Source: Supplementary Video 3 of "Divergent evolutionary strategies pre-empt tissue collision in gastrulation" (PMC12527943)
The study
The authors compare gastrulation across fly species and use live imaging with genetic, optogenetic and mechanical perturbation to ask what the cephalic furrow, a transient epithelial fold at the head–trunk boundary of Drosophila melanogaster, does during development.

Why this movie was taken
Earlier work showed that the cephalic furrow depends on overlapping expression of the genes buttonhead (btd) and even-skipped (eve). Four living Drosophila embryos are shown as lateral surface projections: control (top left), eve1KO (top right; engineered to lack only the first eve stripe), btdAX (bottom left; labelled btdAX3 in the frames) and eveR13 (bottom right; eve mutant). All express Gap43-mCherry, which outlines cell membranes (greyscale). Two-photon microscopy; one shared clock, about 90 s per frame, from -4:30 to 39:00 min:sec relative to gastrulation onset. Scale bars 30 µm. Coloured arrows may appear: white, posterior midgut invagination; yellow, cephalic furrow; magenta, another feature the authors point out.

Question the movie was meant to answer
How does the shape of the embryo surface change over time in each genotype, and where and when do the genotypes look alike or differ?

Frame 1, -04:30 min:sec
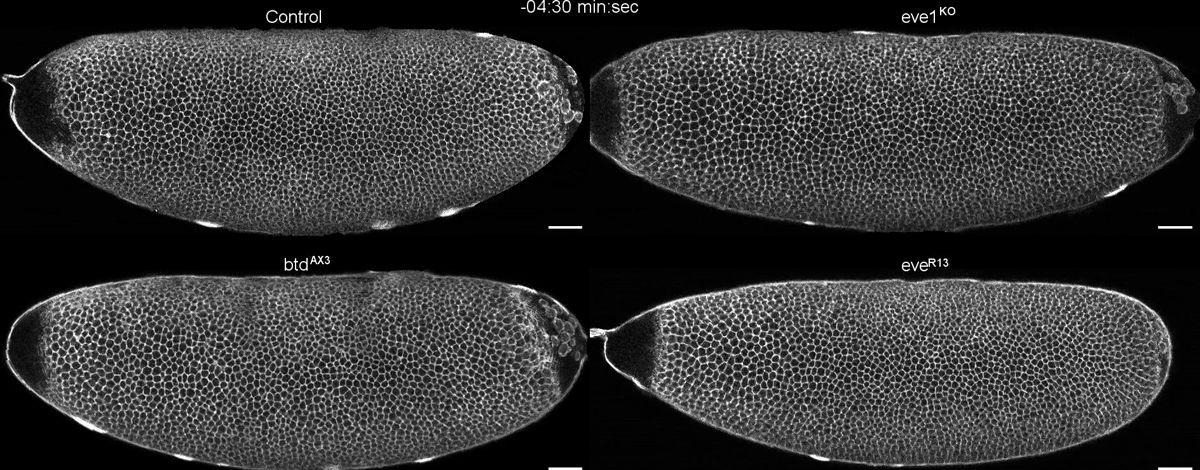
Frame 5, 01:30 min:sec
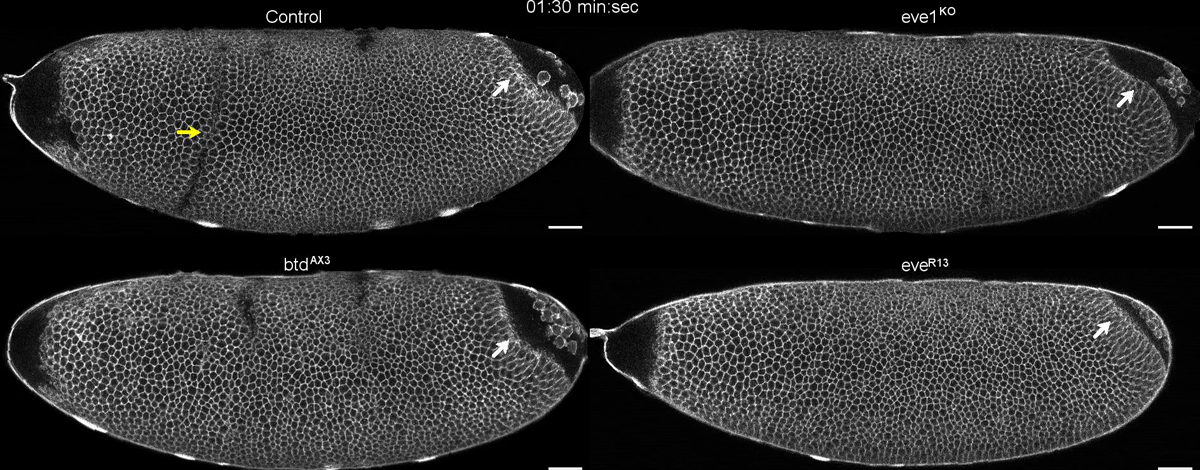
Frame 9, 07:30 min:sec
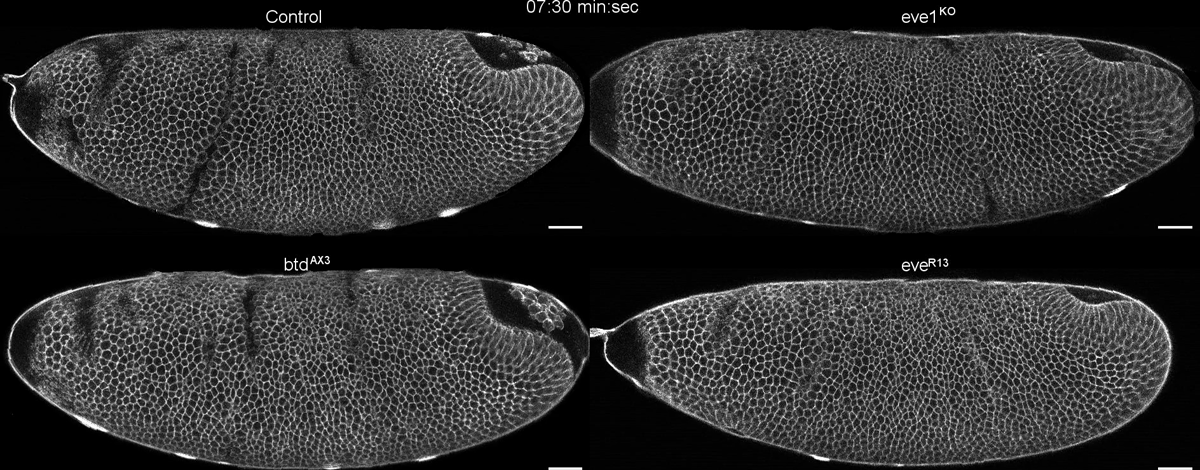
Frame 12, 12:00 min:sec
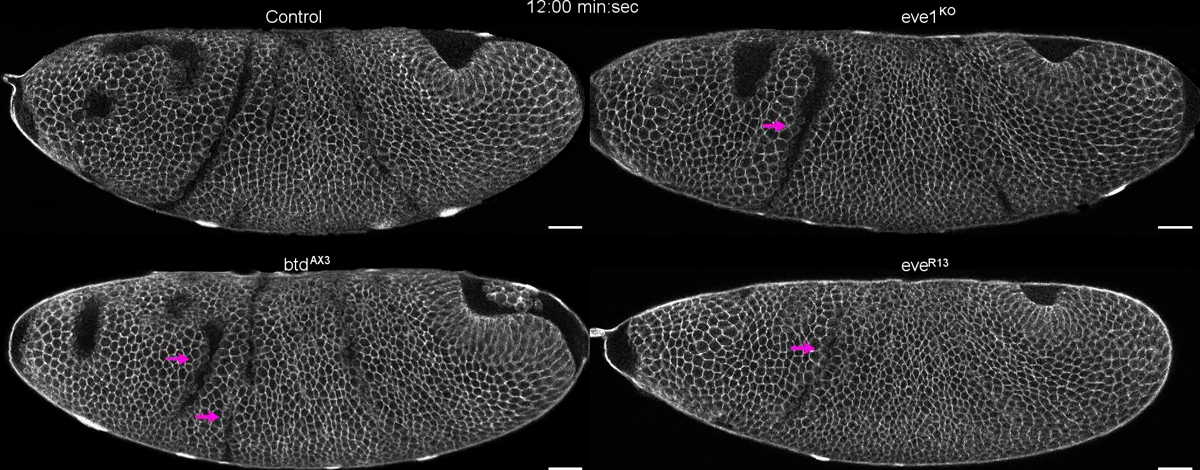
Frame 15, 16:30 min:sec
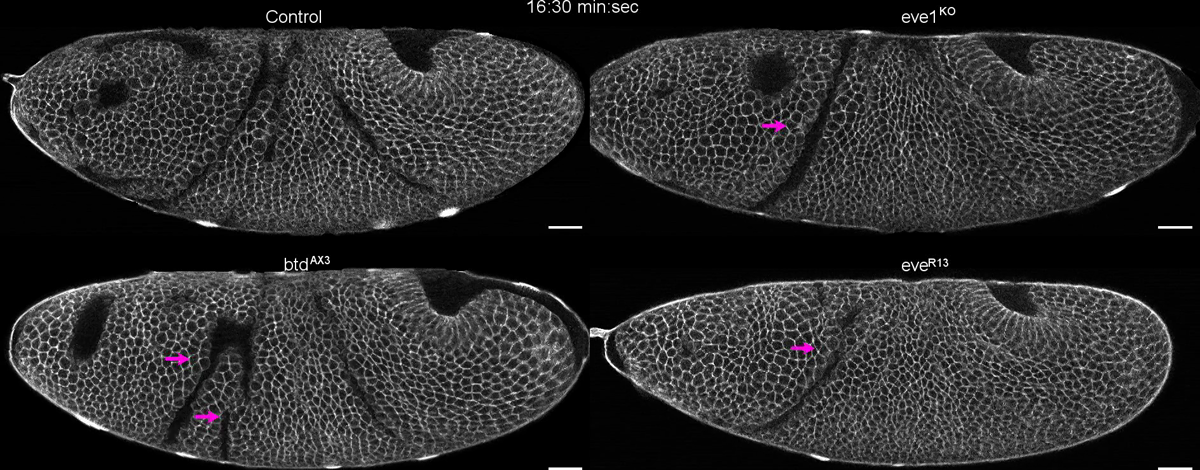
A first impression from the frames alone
The oblique trunk groove seems to start as two separate folds, and the ventral one appears by 1:30 in eve1KO. Seen: in the control a dorsal groove grows down from the back while a separate short ventrolateral slit is visible by about 9:00. A gap separates them at 10:30, and they form one oblique groove by about 13:30–15:00. In eve1KO a ventrolateral slit at a similar level is visible by 1:30, long before its head–trunk fold, without a comparably deep dorsal partner. Inference: the ventral slit is probably a distinct fold, not just the lower end of a posterior transverse fold. It may be an early buckling or patterned site, and its early start in eve1KO could mean trunk compression is relieved there before the head–trunk boundary fails. Tilt about the long axis could make it easier to see in eve1KO.

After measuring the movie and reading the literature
An early trunk slit, probably one seam
In one fly embryo lacking its head furrow, a small slit opens low on the trunk within two minutes of gastrulation onset; it seems to lie on the same faint line of narrow cells as the normal posterior dorsal fold, so it may be one end of a seam and not a separate fold, but no depth image tests this.

The tests that would decide this are missing: no depth section crosses the slit, no marker is registered to it, and only one eve1KO trunk is available. I could not run them.

The early slit itself is real in that one embryo. A dark, nearly vertical mark appears in the ventrolateral trunk at frame 5 (1:30), where a dark-line score moves to twice background. It stays above background through frame 13 and is gone by frames 14-15. It drifts with the tissue while a bright shell spot stays put. In the one control, a short ventral slit is visible at 9:00-10:30 and joins the dorsal groove by about 15:00. My score does not time that slit cleanly, because its maxima sit at a window edge and probably catch the descending groove.

Whether these are two folds is open, and I lean against it. In eve1KO there is a dorsal notch in line with the slit, at the very edge of the view. A bright line of narrow cells lies between them in 4 of 7 frames tested, and in 2 of 5 control frames. It is not detected in eve1KO frames 9-11, and the test is lenient, with hand-placed lines and offsets near its limit. By eye, one stg embryo in Supplementary Video 5 shows an unbroken line from dorsal to ventrolateral. Extended Data Fig. 4c shows posterior myosin lines in control and eve1KO, but that they mark this seam is inference. One seam dropping out of a fixed-offset projection at separate heights would explain the pictures; a separate ventral fold is not excluded.

The compression idea is weaker. The slit fades within about three minutes of the head-trunk buckle opening, which would fit. Yet the furrowless eveR13 embryo shows no slit above background, the lateral btdAX embryo shows only a late descending groove, and the control has a slit despite its furrow. A ventrally viewed btdAX embryo has a dark ventrolateral patch at about 3:00, so view or embryo variation may matter. The eve1KO construct also lacks the late eve enhancer, so trunk patterning may differ. With one embryo per genotype in this view, none of these causes can be separated.

The paper pictures the slit in Fig. 2d1 without marking it, and its text discusses extra buckling in the head. The companion paper reports variable folds near the head-trunk boundary, and actomyosin-based parasegment grooves are known. What is left is a small, unmeasured detail of a known kind, best settled by depth sections through several eve1KO and control embryos.

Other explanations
(1) Separate ventrolateral fold. For: dark gap in control by eye at 9:00-10:30; eve1KO slit opens before any dark flank groove and the seam is not detected at frames 9-11. Against: bright line joining notch and slit in the earlier frames. About 25%; only depth sections decide.
(2) Compression relieved there before the head-trunk boundary fails. For: in 1 of 1 eve1KO the slit opens about 10 min before the buckle and fades 1.5-3 min after it opens. Against: the control, which has a furrow, shows a slit at a similar level (by eye); eveR13, with no furrow, shows none. Fading could equally follow ventral drift or tissue stretch. About 10%, untested.
(3) Trunk patterning changed in eve1KO: the construct also lacks the late element, and the slit lies roughly near Eve stripes 5-6 (eye estimate). About 20% as the cause of timing, untested.
(4) Egg-shell dent or noise: it moves with tissue while the bright shell spot stays fixed, and is above null for nine frames (5-13). Under 5%.
Rivals 1 and 4 concern what the slit is; 2 and 3 concern timing, so the figures do not sum to one.

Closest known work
Nearest opened: PMC12527948 (companion, by keyword): variable ectopic folds near the head-trunk boundary, in 28 of 36 wild types and over 92% of btd and eve mutants, read as compression; same kind of variable folding, different place. PMC5964650 (opened, by keyword): actomyosin-dependent grooves at parasegment boundaries, normally kept shallow; similar transverse grooves, described there at later stages (stage 10 images). PMC12527943 (source, opened): pictures the slit, does not describe it. PMC5843464 and PMC13060839 (opened, by keyword): whole-embryo flow and germ-band mechanics, no such groove in passages read. PMC9687003 and PMC8675927: abstracts only. Left as new: the timing and position of one slit in one eve1KO embryo, and its collinearity with a dorsal notch.

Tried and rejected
Script 19 returned no output. Both control ventral windows hit their edges, so the control onset rests on sight and ridge maps; the btdAX ventral score has the same weakness. Dorsal and middle null windows overlap other furrows in later frames and late comparisons were dropped. The bright-seam test failed in eve1KO frames 9-11, and in control frames 10-12 the line is dark. The dark version of the seam test showed nothing in eve1KO (z -1.0 to 0.2). MOESM10 control shows no clear slit. The MOESM10 and MOESM8 comparisons were by eye, and ventral and lateral embryos are aligned to gastrulation by different criteria, so their clocks may differ slightly. MOESM14 was not viewed.

